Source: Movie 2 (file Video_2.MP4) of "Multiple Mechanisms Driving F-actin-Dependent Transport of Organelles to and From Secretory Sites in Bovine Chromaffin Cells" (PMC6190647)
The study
The authors culture chromaffin cells isolated from bovine adrenal glands, depolarise them with high potassium (59 mM KCl) to trigger secretion, and use live confocal microscopy to study the F-actin cytoskeleton, secretory vesicles and mitochondria.

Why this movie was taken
It is part of the basic description of F-actin in stimulated cells, and of a comparison between recordings at 22ºC and 30ºC. This one is at 30ºC. One living cell is shown in a single equatorial confocal plane. It expresses EGFP-LifeAct (green), a peptide that binds F-actin. No drug treatment is mentioned. The file opens with a text title card. An "S" indicates the stimulus time, and arrows are added by the authors to point out places of interest. The methods describe 60 s recordings with stimulation from 10 to 50 s; playback is 5 times accelerated. No clock or scale bar is visible in the frames supplied; the paper gives a cell diameter of around 20 µm.

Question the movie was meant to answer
Does the F-actin at the cell periphery change during depolarisation at 30ºC, and if so where, when and by how much?

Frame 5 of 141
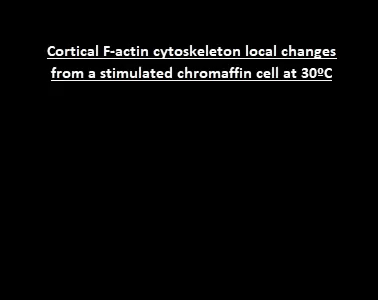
The system is a single bovine chromaffin cell, the adrenal medullary cell that releases catecholamines from dense-core vesicles. Beneath its plasma membrane lies a cortex of cross-linked actin filaments, which other work describes as both a barrier that holds vesicles back and a scaffold that, with myosin II, helps move them to release sites. High potassium depolarises the membrane and opens voltage-gated calcium channels, and the calcium that enters triggers vesicle fusion. In earlier studies calcium also activated severing proteins such as scinderin, thinning the cortex in places, while new filaments could assemble elsewhere. Warming to 30ºC should speed these enzyme- and motor-driven steps compared with 22ºC.

EGFP-LifeAct reports where filaments are concentrated, so in an equatorial section the cortex should appear as a rim. A local drop in signal could mean disassembly, but also filaments moving aside or the membrane shifting out of the plane; calcium and secretion themselves are not reported here.

The cell's state cannot yet be read, because this frame holds only the title card, whose wording, "local changes", is the authors' conclusion rather than evidence. The resting cortex before the stimulus will be the baseline to judge it against.

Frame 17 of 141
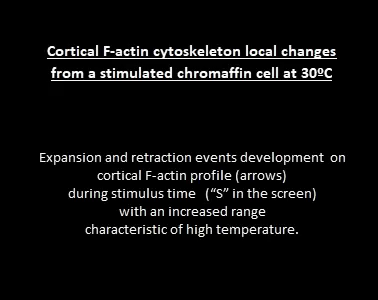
The cell has still not appeared, so nothing can yet be said about its cortex; only the authors' caption has been added. It claims that the cortical F-actin profile expands and retracts during the stimulus, over a greater range at the higher temperature.

That claim shifts what to look for, from loss of filaments alone to movement of the actin-lined cell edge. Outward movement could come from actin polymerising against the membrane, or from pressure pushing out a locally weakened cortex, as in blebs of other cells; retraction would probably need myosin II contraction or filament disassembly. Because motors and polymerisation run faster when warm, larger excursions at 30ºC are plausible, but this one cell cannot show a temperature effect without the 22ºC recording. Similar movements before "S" would mean the resting cortex is already restless, and a shift of the whole outline would suggest drift or swelling rather than local remodelling.

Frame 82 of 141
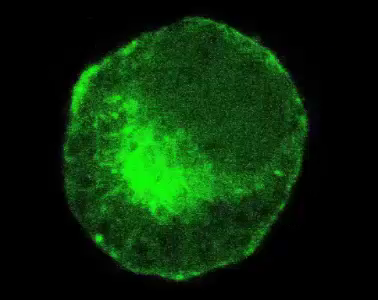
The chromaffin cell now shows its actin architecture, probably at rest, since neither "S" nor an arrow is displayed. LifeAct marks a thin, nearly continuous cortex, already uneven before any visible cue: one flank carries a thick F-actin band, small foci dot other stretches, and some segments are faint. A thin stretch during stimulation therefore need not mean calcium-driven severing; it has to be compared with this baseline.

Deeper in, a large LifeAct-rich mass sits beside a smooth, dim, rounded region that is probably the eccentric nucleus. The mass could be dense perinuclear actin around the Golgi, but accumulated probe is also possible, and its near-saturated signal hides internal change. Fine strands and puncta reach from it toward the thick-band flank; in other chromaffin cell studies, such strands form a cytoplasmic mesh that cages vesicles and mitochondria.

The outline is slightly angular, perhaps reflecting uneven cortical tension, but one image cannot show movement.

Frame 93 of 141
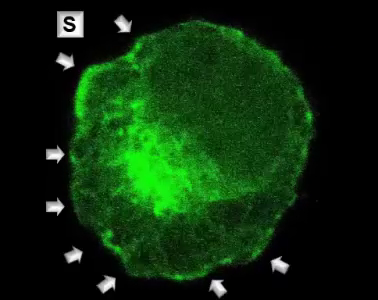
The chromaffin cell is now reshaping its actin-lined edge locally, beginning before "S". At the upper end of the thick F-actin band a shoulder pushes out by only about 0.3 µm (assuming a 20 µm cell), while the cortex beside it folds inward, leaving a notch roughly half a micron deep. The notch is shallow at first, then deepens quickly around the appearance of "S". The lower flank also indents, and the corner between it and the base moves out by about 0.4 µm. The cell drifts by some 0.3 µm, but drift would not move neighbouring stretches in opposite directions.

The thick band stays dense and nearly in place, so the lobe owes more to infolding beside it than to a bleb through a severed cortex. LifeAct foci sit at the notch, and another focus, on the lower flank, spreads into a short band as the edge there indents. Myosin II pulling on these actin-rich sites could draw them in and squeeze cytoplasm into adjacent lobes, although folded membrane would also look brighter.

"S" appears about ten frames after the cell does, matching the protocol's 10 s if frames are one second apart, so the earlier deformation is probably resting activity. The central mass barely changes once overall fading is allowed for.

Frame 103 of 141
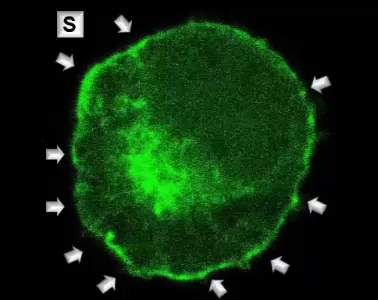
The chromaffin cell is now folding and unfolding its edge within seconds while F-actin builds up along it, so its cortex is being remodelled locally during the stimulus. The notch beside the thick-band lobe holds its depth at first, then opens late in the interval: its floor moves out by about 0.4 µm while the lobe's shoulder stays out, leaving an almost straight edge with a short LifeAct spur just inside. The lower-flank indentation deepens first, then also straightens, as its focus condenses into a bright hooked band. A third, shallow fold forms between the base and the nuclear side and flattens again. Such brief folds fit transient pulling, perhaps by myosin II, followed by release or by cytoplasmic pressure.

A few seconds after "S", the basal LifeAct rim starts to brighten, gaining about two-thirds by the end, and the nuclear-side rim becomes more continuous. In permeabilised bovine chromaffin cells calcium drives new actin assembly beneath the membrane (PMC3734226), so assembly may outweigh severing here. The central mass shrinks by about a fifth, even allowing for fading; actin may be redistributing, or the focus may have shifted.

Late in the interval, faint, LifeAct-poor protrusions appear outside the nuclear-side rim, the first sign of membrane extending beyond dense cortex.

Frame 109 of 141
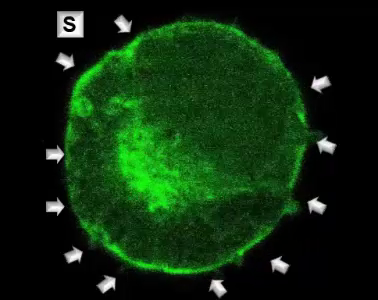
The chromaffin cell now pulls its thick-band lobe back in and finishes smoothing the lower flank, while deforming elsewhere. The lobe's shoulder sinks by about 0.4 µm relative to the cell centre, turning the rounded corner into an oblique edge. The hooked LifeAct band on the lower flank dims and spreads as the edge rounds out. The notch beside the lobe stays as a shallow kink around an F-actin wedge, consistent with repeated local contraction, and the basal rim brightens further.

The nuclear side flattens between two sites; the rim there becomes patchy. One of its faint protrusions fades from view while another enlarges to about a micron, and the lower focus becomes a similar outward bump with weak LifeAct. Local severing and cytoplasmic pressure could explain this, but so could membrane tilt. The cell also drifts about half a micron, which moves the rim without remodelling it.

Inside the lobe, a faint ring about 1.5 µm wide brightens and meets the cortex as the thick band's lower end thins. It is far larger than a dense-core vesicle; it may be actin around an endocytic vacuole, or a membrane fold in cross-section. Cortical filaments may be redistributing into it, though a focal change is possible.

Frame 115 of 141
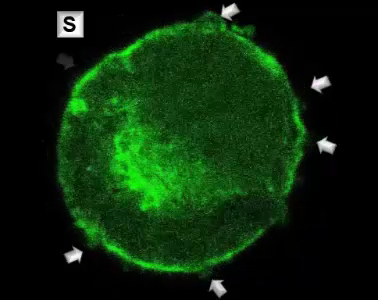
The chromaffin cell now pushes out small, weakly actin-lined protrusions at its top while concentrating F-actin beside them. A broad bulge grows gradually to about a micron, and beside it a LifeAct dot appears first, then gives way late to a second, flatter projection. A brighter rim remains beneath them, as if membrane had lifted off a surviving cortex. That fits blebs driven by cytoplasmic pressure, although ruffles entering the plane could look similar. Next to them, on the upper nuclear side, the LifeAct rim condenses into a thick band, brightening by more than a third in these few seconds; local assembly or contraction could each do this.

The faint flank below the thick band starts to bow outward. Much of its shift is drift, which the central mass shares, but about 0.2 to 0.3 µm remains relative to the cell centre, so pressure may be pushing out a thinly supported stretch. The lower nuclear side eases inward.

The ring compacts into a solid focus over the first few frames, consistent with a closing vacuole or fold, or with a focal change. The lower nuclear-side bump fades as LifeAct foci above it brighten and extend, favouring local redistribution over general F-actin loss.

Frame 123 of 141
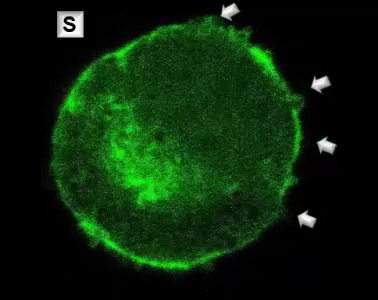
The chromaffin cell is maturing its top protrusions and pushing out another at a thin stretch of cortex. At the top, the bulge and its neighbour merge into a ragged fringe with patchy LifeAct inside, while the rim beneath loses definition. In blebs of other cells, the old cortex breaks down as actin reassembles under the lifted membrane; ruffling remains possible. On the nuclear side, a projection of under a micron grows gradually between two brighter rim segments, where pressure would meet least resistance. The faint flank below the thick band bows out further, to about half a micron beyond its earlier position relative to the cell centre, again where LifeAct is weak.

F-actin is also redistributed along the edge. The upper nuclear-side band becomes denser still, while the rim between the base and the lower nuclear side fades by about a quarter, through local disassembly or membrane tilt. The lower-flank patch tightens and joins the basal rim, probably rebuilding continuous cortex where the fold had been.

The lobe rounds as its thick band thins, and its compact focus dims but stays at the edge, so no vacuole is seen leaving; a flattening fold or a closed actin cluster would both fit. Sideways drift of roughly a quarter of a micron accounts for some whole-edge advance.

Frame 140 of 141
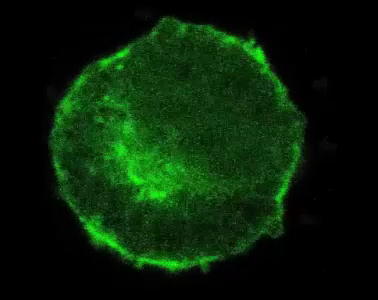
The chromaffin cell now runs several protrusions through what looks like a bleb cycle, each at a different stage. On the nuclear side, the small projection inflates into a dim, rounded dome, then spreads into a shoulder as the LifeAct rim across its base fades. A second dome, roughly 1.3 µm high, appears below it where the cortex had thinned, and later gains LifeAct signal. Another swells at the top, toward the lobe, while the older top bulge subsides onto a continuous rim and its ragged neighbour shrinks to a stub.

This sequence favours pressure-driven blebbing over ruffling: membrane lifts at weak cortex, the old cortex disassembles, and actin reassembles beneath the new edge. The older bulge's return would be the retraction step, which in other cells needs a re-formed contractile cortex; the newer domes do not retract.

All three newer domes arise while "S" is still shown, and they outlast it once it disappears. Lingering calcium or slow cortical recovery could explain this, but a stimulus-independent cause is possible given the earlier unlabelled movement. The thick band and the upper nuclear-side band dim while the basal and lower-flank bands stay dense. Overall, peripheral F-actin is redistributed locally, with roughly micron-scale edge excursions and no general loss.

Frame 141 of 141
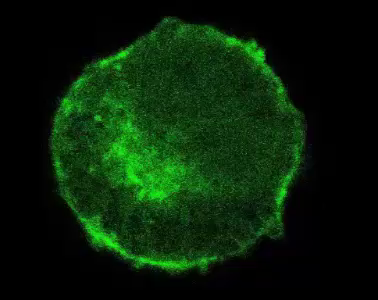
The chromaffin cell does not visibly remodel its cortex across this single frame step. The top bulge, the nuclear-side shoulder and the smaller dome below it all keep their positions and their weak LifeAct edges, while the dense bands at the base, lower flank and upper nuclear side persist. Slight differences in the rim and central mass are within frame-to-frame noise.

This tells us that the protrusions last longer than one frame and that the cell ends the recording without returning to its earlier, smoother outline. Their cortex is probably still rebuilding, since in blebs of other cells actin must reassemble before myosin II can pull the membrane back. The inward folds seen earlier did reverse, so retraction of these domes may simply fall after the movie ends. Whether depolarisation drives the cycle remains unproven, because some deformation preceded "S" and no unstimulated control is shown.

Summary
The chromaffin cell's actin cortex resists membrane deformation and, in other studies, both restrains secretory vesicles and helps move them to release sites. Potassium-evoked calcium entry can sever or rebuild it locally. The cell is shown for 60 frames, with "S" on the 11th to 50th, which matches the 10–50 s stimulus at one frame per second.

At frame 82, 10 s before "S", LifeAct marks an uneven but nearly continuous cortex. By frame 93 a notch has folded in beside the thick band and the lower flank has begun to indent, starting before the label. During the first half of stimulation (frames 93–109) these folds deepen and reverse, a third comes and goes near the base, the basal rim nearly doubles in brightness, and faint protrusions appear on the nuclear side. From frame 109 to 123, bleb-like protrusions grow at the top and nuclear side as a dense F-actin band builds between them. "S" disappears after frame 131, yet domes remain at frame 141. The cell thus redistributes cortical actin locally, probably combining contraction, cytoplasmic pressure and reassembly.

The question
The movie answers this partly. Peripheral F-actin clearly changes while "S" is shown: compare frame 82 with 109 and 123. Changes are local, at the thick-band notch, lower flank, base, top and nuclear side; inward folding dominates early and protrusion later. Edge excursions are about 0.3–0.6 µm for the folds and 1–1.3 µm for the largest domes, up to roughly 6–7% of an assumed 20 µm diameter. LifeAct rises at the base and upper nuclear side and falls in the thick band. The mean rim gains about a quarter by frame 106 although the whole signal fades by about a fifth over the recording, so there is no general loss; focal change may contribute. Causation by depolarisation is unproven, since small deformation began before "S" and no unstimulated cell is shown. The paper's 22ºC cell moves its edge by a similar fraction of its own diameter, so this pair alone does not establish a temperature effect.

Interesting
First, protrusions repeatedly emerge at thin cortex beside dense F-actin bands (frames 123, 141). Contraction of the bands may drive pressure blebs through weak neighbours. The paper's cell expressing unphosphorylatable myosin light chain moves its edge less than half as much, which supports a myosin II role. Confidence is moderate, with one cell each. Imaging a membrane marker, LifeAct and myosin II together, with and without blebbistatin, would separate blebs from ruffles.

Second, the central LifeAct mass holds steady before "S", then loses about a third of its area by frame 112 as the basal rim brightens. Internal actin may feed cortical assembly, which calcium drives in permeabilised chromaffin cells (PMC3734226). This is opposite to the calcium-activated formin response of other cells, where perinuclear actin rises and cortical actin falls (PMC5140269). Confidence is low, because a focal shift could do both. Fast z-stacks, or photoactivatable actin marked in the mass, would show whether actin reaches the rim.

Third, a LifeAct ring about 1.5 µm wide meets the lobe cortex (frame 109), then compacts into a focus that stays at the edge (by 123). The paper's movie of F-actin rings shows a similar ring form during stimulation and fill into a solid cluster, so this is probably a real actin structure, such as a coated endocytic vacuole or closing fold. Confidence is low on which. Extracellular fluorescent dextran with a membrane dye would reveal whether it encloses fluid and seals off.

